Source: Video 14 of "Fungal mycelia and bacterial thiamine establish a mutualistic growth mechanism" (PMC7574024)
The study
The authors co-culture filamentous fungi with bacteria and use live imaging, genetics and metabolite analysis to ask how the two partners affect each other's spread and growth. Most of the work uses Aspergillus nidulans and Bacillus subtilis.

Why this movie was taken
To look at a naturally occurring pair. A fungus, Trichoderma sp., and a bacterium, Pantoea sp., were isolated together from natural soil and are shown in co-culture on a minimal-medium agar plate. It is a single greyscale transmitted-light view with no fluorescent marker; the long filaments are Trichoderma hyphae and the bacteria are Pantoea cells. No mutant or added treatment is mentioned for this movie. The printed clock runs from 0 to 59.655 (unit not printed, apparently seconds) over 292 frames, about 0.2 s apart; the printed scale bar is 20 µm. The published caption instead gives three images/s, 30 s in total and a 10 µm bar, so the timing and scale are not fully certain.

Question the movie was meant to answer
Where are the bacterial cells relative to the hyphae, and what, if anything, do they do over time?

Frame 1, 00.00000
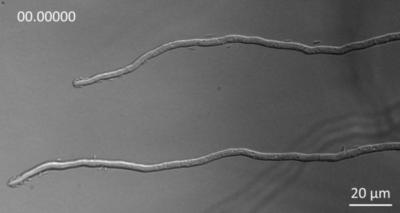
Two Trichoderma hyphae are extending over the agar in the same direction, and Pantoea cells have already settled close to them. Each hypha is a walled tube that lengthens only at its apex: in filamentous fungi generally, turgor and vesicles delivered along the cytoskeleton supply membrane and wall-building enzymes there, while the older wall behind stays rigid. Both apices are in view, with the older hypha trailing behind them.

Pantoea is a rod-shaped bacterium, usually flagellated, and needs liquid to swim. On an agar surface that liquid is scarce, but in other fungal-bacterial pairs a thin water film held along the hyphal wall acts as a track, and hyphae can also leak nutrients. The movie asks whether this natural soil pair works that way.

Here small rods and specks, probably Pantoea, lie against the hyphal flanks and cluster around both tips, some of them angled away from the wall, whereas the agar between the hyphae is almost bare. This distribution fits confinement to a hyphal film, but attachment to the wall or growth in place would look the same. A single frame cannot show motility; displacement of individual cells along the wall over the next seconds would separate swimming from adhesion.

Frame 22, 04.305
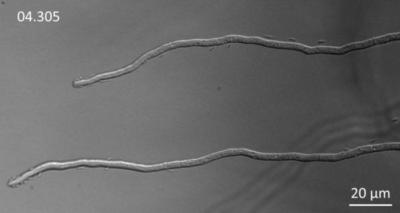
Pantoea cells are running along the Trichoderma hyphae in both directions, most probably by flagellar swimming in liquid held against the wall, as shown for Serratia on Mucor hyphae [PMC5780524]. On the outer flank of the lower hypha, a rod leaves the neighbourhood of the tip and covers about 60 µm toward the older hypha by about 4.5 s, roughly 17 µm/s. Meanwhile a rod on the inner flank slides about 12 µm tipward at 3 µm/s. On the outer flank of the upper hypha, two rods approach each other and meet near 3 s, then move apart. Movement this fast rules out growth in place, which takes tens of minutes per division.

Other cells are held. A rod lying parallel to the older outer flank of the upper hypha shifts less than 2 µm, and one beneath its crest keeps its site. Steady flow would not move neighbours in opposite directions while leaving others in place.

Cells crowd the last 10–15 µm behind each apex, possibly because the film ends at the tip and they must turn back. Most of the agar stays empty, though from about 3 s one rod stands some 12 µm clear of the older lower hypha. Neither apex advances measurably in four seconds.

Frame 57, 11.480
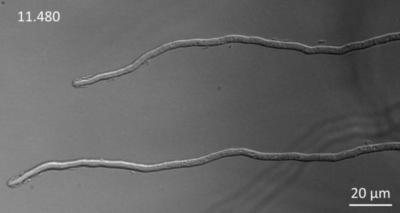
Pantoea cells turn round and retrace long stretches of Trichoderma wall, which strengthens the case for swimming in a shared liquid film. The fast rod on the lower hypha reverses about 80 µm behind the tip and is back among the apical cells by about 8.8 s, at 15 µm/s. On the outer flank of the upper hypha, a rod dashes about 60 µm toward the older hypha by 6.3 s at roughly 24 µm/s, swinging several micrometres off the wall, then heads back tipward. It passes the parallel rod on the older flank in both directions, yet that rod stays at its site throughout. Local flow strong enough to carry one cell would be expected to disturb the other.

Slower cells wander a few micrometres back and forth. On the inner flank of the lower hypha, one projects from the wall for about two seconds, perhaps through brief adhesion, while another slides into the apical crowd by about 10 s.

Confinement is looser at the older end: the rod standing clear of the lower hypha travels to its wall by about 8 s, so wet agar probably reaches beyond the film there. No cell crosses onto the agar ahead of either apex. Chemotaxis toward leaked nutrients remains untested.

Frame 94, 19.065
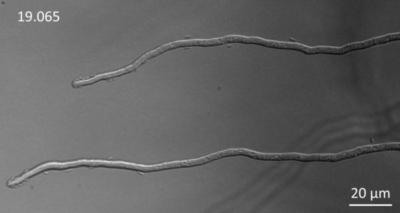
Pantoea cells use the Trichoderma wall as a track at very different paces. On the older flank of the upper hypha, the rod lying parallel to the wall stays put until about 14.5–15 s, then moves about 13 µm tipward by 18.5 s at roughly 3–4 µm/s and stops again. Its start after a long rest suggests a held cell that came free. At the same time, two rods nearer the crest of that flank run tipward together at about 9–12 µm/s. At about 18 s, some 50 µm behind the tip, they part: one continues toward the apex while the other turns back.

On the outer flank of the lower hypha, a rod moving away from the tip at up to 10 µm/s meets another moving slowly tipward near 14.5 s, and both go on, probably past each other. Independent starts, stops and opposite courses favour self-propulsion over a current. Drag in a thin film or intermittent wall contact could explain the slower cells.

Near the older end of the lower hypha, a rod settles by about 17 s and stands away from the wall, perhaps held at one pole. No cell is seen on the agar ahead of the apices. Both apices have crept forward by 0.3–0.4 µm since the start, near the limit of detection.

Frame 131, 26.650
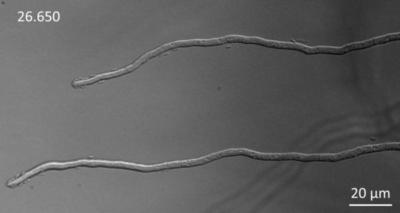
Pantoea cells show two behaviours on the same Trichoderma walls: some make long runs, while others stay in place and turn. On the outer flank of the upper hypha, one of the two rods that had run tipward together reaches the apical crowd by about 22 s, at roughly 11 µm/s. The one that turned back moves past the crest at 5–6 µm/s until about 23.5 s, then apparently dashes some 40 µm toward the older hypha by 25 s, at about 30 µm/s. It passes a rod that keeps its site on the same flank, so a common current cannot explain both.

On the older end of the lower hypha, a single rod remains beside the wall for the whole 7.5 s but changes from upright to tilted to nearly parallel with the hypha. The stationary rod on the upper outer flank and the one beneath the crest also change angle without leaving. Pivoting in place suggests cells held at one pole or wedged at the film's edge, turned by their flagella; Brownian jostling could contribute.

On the inner flank of the lower hypha, a rod that had wandered over about 10 µm begins a steady tipward run after 24.5 s. Cells still shift around both apices, which have each advanced about 0.5–0.6 µm since the start.

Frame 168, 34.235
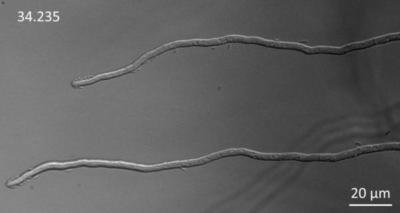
Pantoea cells leave the Trichoderma wall near the older end of the lower hypha but keep to it elsewhere. A second rod comes in from the older side at about 27.3 s, some 5 µm clear of the wall, approaches the pivoting rod so that both stand upright near 30 s, then moves outward again by 34 s. Liquid probably spreads wider there, or the agar itself is wetter. The first rod stays beside the wall and begins to drift tipward after about 30 s, so one cell had been pivoting there.

On the inner flank of the lower hypha, the rod already under way runs tipward at about 5 µm/s to 18 µm behind the tip by 30.5 s, pauses for about 2.5 s, then moves on toward the apical crowd. On the outer flank, another moves away from the tip until about 29.5 s, turns and comes back some 15 µm. On the upper hypha, the rod that had rested on the outer flank since about 18.5 s resumes its tipward advance after 31.5 s, covering 7–8 µm, while the rod beneath the crest pivots but never leaves.

No cell crosses onto the agar ahead. Both apices have now extended by about 0.65–0.8 µm, so the bacteria move hundreds to thousands of times faster than their track lengthens.

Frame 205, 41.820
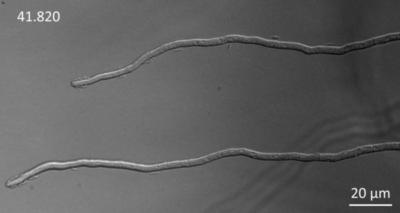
Pantoea cells make round trips along the Trichoderma walls, including out of the apical crowd and back toward it. On the outer flank of the upper hypha, a cell leaves the apical region near 37 s, travels about 30 µm toward the older hypha at roughly 10 µm/s, turns at about 40.5 s and is heading back at 41.8 s. On the outer flank of the lower hypha, another runs about 40 µm away from the tip by 36 s at 16 µm/s and comes back more slowly. Apical cells are therefore exchanged with the flanks rather than permanently trapped.

The rod farthest from the older lower hypha moves off toward the older side, some 8 µm from the wall, by 36 s. The one that had pivoted beside that wall is now clearly under way: it accelerates after 38 s and runs tipward at about 4 µm/s, nearly 20 µm by 41.8 s.

On the outer flank of the upper hypha, the rod that had moved tipward rests again from about 34.5 s, swinging from tilted to nearly parallel. A neighbour stands and pivots from about 36 s to 41 s, then departs toward the older hypha at about 11 µm/s. Holding is thus temporary. No cell passes the tips, which have extended 0.7–1.0 µm since the start.

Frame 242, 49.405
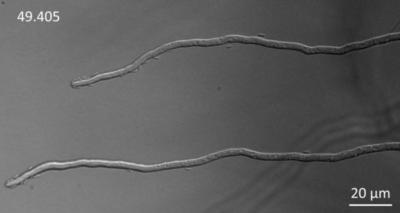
Pantoea cells give the best evidence yet for self-propulsion, moving fast, slowly and not at all on one stretch of Trichoderma wall. A rod comes in near the older end of the upper hypha at about 43 s, several micrometres off the wall, joins the inner flank and runs nearly 100 µm tipward by 49.4 s at a steady 16 µm/s. At about 47.7 s it passes the rod held beneath the crest, which stays in place.

On the older part of the lower hypha, the rod already running tipward covers about 13 µm more by 45.2 s, then reverses and goes back about 8 µm by 49.4 s. On the outer flank of the upper hypha, the resting rod edges back about 3 µm until 44.8 s, then advances about 10 µm tipward by 47.8 s and pauses again. A steady current would not produce these reversals. On the outer flank of the lower hypha, another rod runs some 35 µm away from the tip between 45 and 48 s.

Other cells stand briefly off the older upper hypha, so the wetter margin is not limited to the lower one. Traffic in both directions makes a simple tipward bias less likely but does not exclude chemotaxis. The tips, which no cell passes, have extended about 0.9–1.2 µm since the start.

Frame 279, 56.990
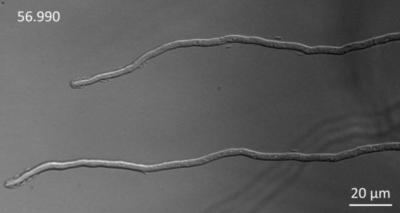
Pantoea cells retrace their paths along the Trichoderma wall, as expected of swimmers that reverse or reorient within a narrow liquid film. On the inner flank of the upper hypha, where a rod had just run tipward, a rod now runs about 70 µm the other way between 52 and 55.3 s, at roughly 21 µm/s, again passing the rod held beneath the crest. It could be the same cell on its return. On the outer flank of the lower hypha, a rod near the bend runs about 45 µm tipward into the apical crowd by 53.2 s at nearly 19 µm/s, while a second comes down to the bend by about 54 s.

Slower cells also turn. On the outer flank of the upper hypha, the rod that had advanced tipward drifts back from about 52 s, faster after 54.5 s, and ends roughly 8 µm toward the older hypha, nearly cancelling its advance. On the lower hypha, the rod beside the older wall moves slightly back until 54 s, then turns and goes 8–9 µm tipward by 57 s.

Fast and slow runs in both directions suggest local exploration, though chemotaxis remains untested. No cell moves onto the agar ahead of the tips, which have advanced about 1.2–1.5 µm since the start.

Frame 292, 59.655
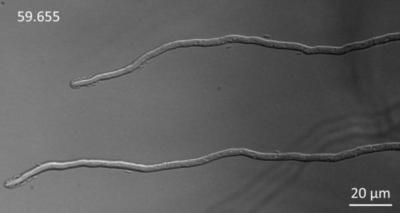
Pantoea cells are still exploring the Trichoderma walls back and forth as the movie ends. On the outer flank of the upper hypha, the rod that had just moved back toward the older hypha turns tipward again, covering about 5 µm, mostly after 57.4 s. Followed without a break since the start, this one cell has alternated long rests with runs in both directions. On the lower hypha, the rod that had left the older wall holds until about 58 s, then goes another 7–8 µm tipward. Meanwhile a cell on the outer flank of the upper hypha moves out of the apical region toward the older hypha, so traffic still runs both ways.

The rod at the bend of the lower hypha shifts several micrometres tipward, while the rod beneath the upper crest has pivoted at one site for the whole minute. Held and travelling cells thus coexist to the end.

Cells rearrange beside both apices without crossing onto the agar ahead. The tips have lengthened by about 1.2 and 1.5 µm in total. Overall, the movie supports hypha-guided motility; it does not directly show the film, flagella or chemotaxis. Adopting the caption's timing and scale together would halve distances and times but barely alter the speeds.

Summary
Trichoderma hyphae act as two-way tracks for Pantoea cells across otherwise nearly empty agar. The bacteria probably swim in liquid held along the fungal wall, as shown for Serratia on Mucor [PMC5780524]; the film itself is not visible here. Cells lie along both hyphae and crowd the last 10–15 µm behind both apices from 0 s. Many can be followed from frame to frame. Some make long runs at about 10–25 µm/s: 60 µm out from the lower tip and back by 8.8 s, about 105 µm tipward along the upper hypha at 43.5–50 s, and 70 µm the other way at 52–55.3 s. Others move at 2–5 µm/s between rests of up to 15 s, and one pivots beneath the upper crest for the whole minute. Several reverse. Near the older ends, cells leave the wall by several micrometres, once by about 12 µm.

Both apices extend steadily, by about 1.2 and 1.5 µm, while bends farther back stay fixed, as tip growth predicts. The rate is close to the 1 µm/min reported for Aspergillus nidulans [PMC5880334]. The bacteria move hundreds to thousands of times faster than their track grows.

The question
The movie answers the question clearly for location and largely for behaviour. Pantoea cells lie against the hyphal walls and around both apices, while the agar between stays almost bare throughout. Confinement is not absolute at the older ends (3–8, 27–36 and 43–49 s). Over time, cells run along the walls in both directions, stop, pivot and reverse, best supported at 0.8–8.8 s, 14.5–25 s and 43–55 s. They enter and leave the apical crowd, but none is detected on the agar ahead of a tip. Self-propulsion is the likeliest explanation, because fast cells pass held ones both ways on the same flank. Identities are uncertain where cells meet or join the apical crowd. Liquid film, flagella, chemotaxis and net dispersal are not shown.

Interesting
Pantoea cells crowd both growing apices throughout, yet cells come and go, as in the round trip from the upper apex at 37–43 s. They may be slowed where the film ends, or attracted by exudates released at the tip. The crowding and exchange are fairly certain, the cause is not. Compare motile, non-chemotactic and non-flagellated mutants, and measure residence times at tips and flanks.

The same walls carry fast runners, slow movers and pivoting cells, and one cell can switch between resting and running. A thinner film could add drag, or a pole could adhere briefly to the wall. I am confident of the behaviour, less so of its cause. Track sparse fluorescent cells at high frame rate, with adhesin or flagellar mutants and altered agar wetness.

Both apices keep growing at a steady 1–2 µm/min by the printed clock and scale despite their bacterial coats, so the bacteria do not stop growth on this timescale. Fixed bends and specks argue against stage drift. Measure tip growth for an hour or more with and without Pantoea to detect slowing or stimulation.

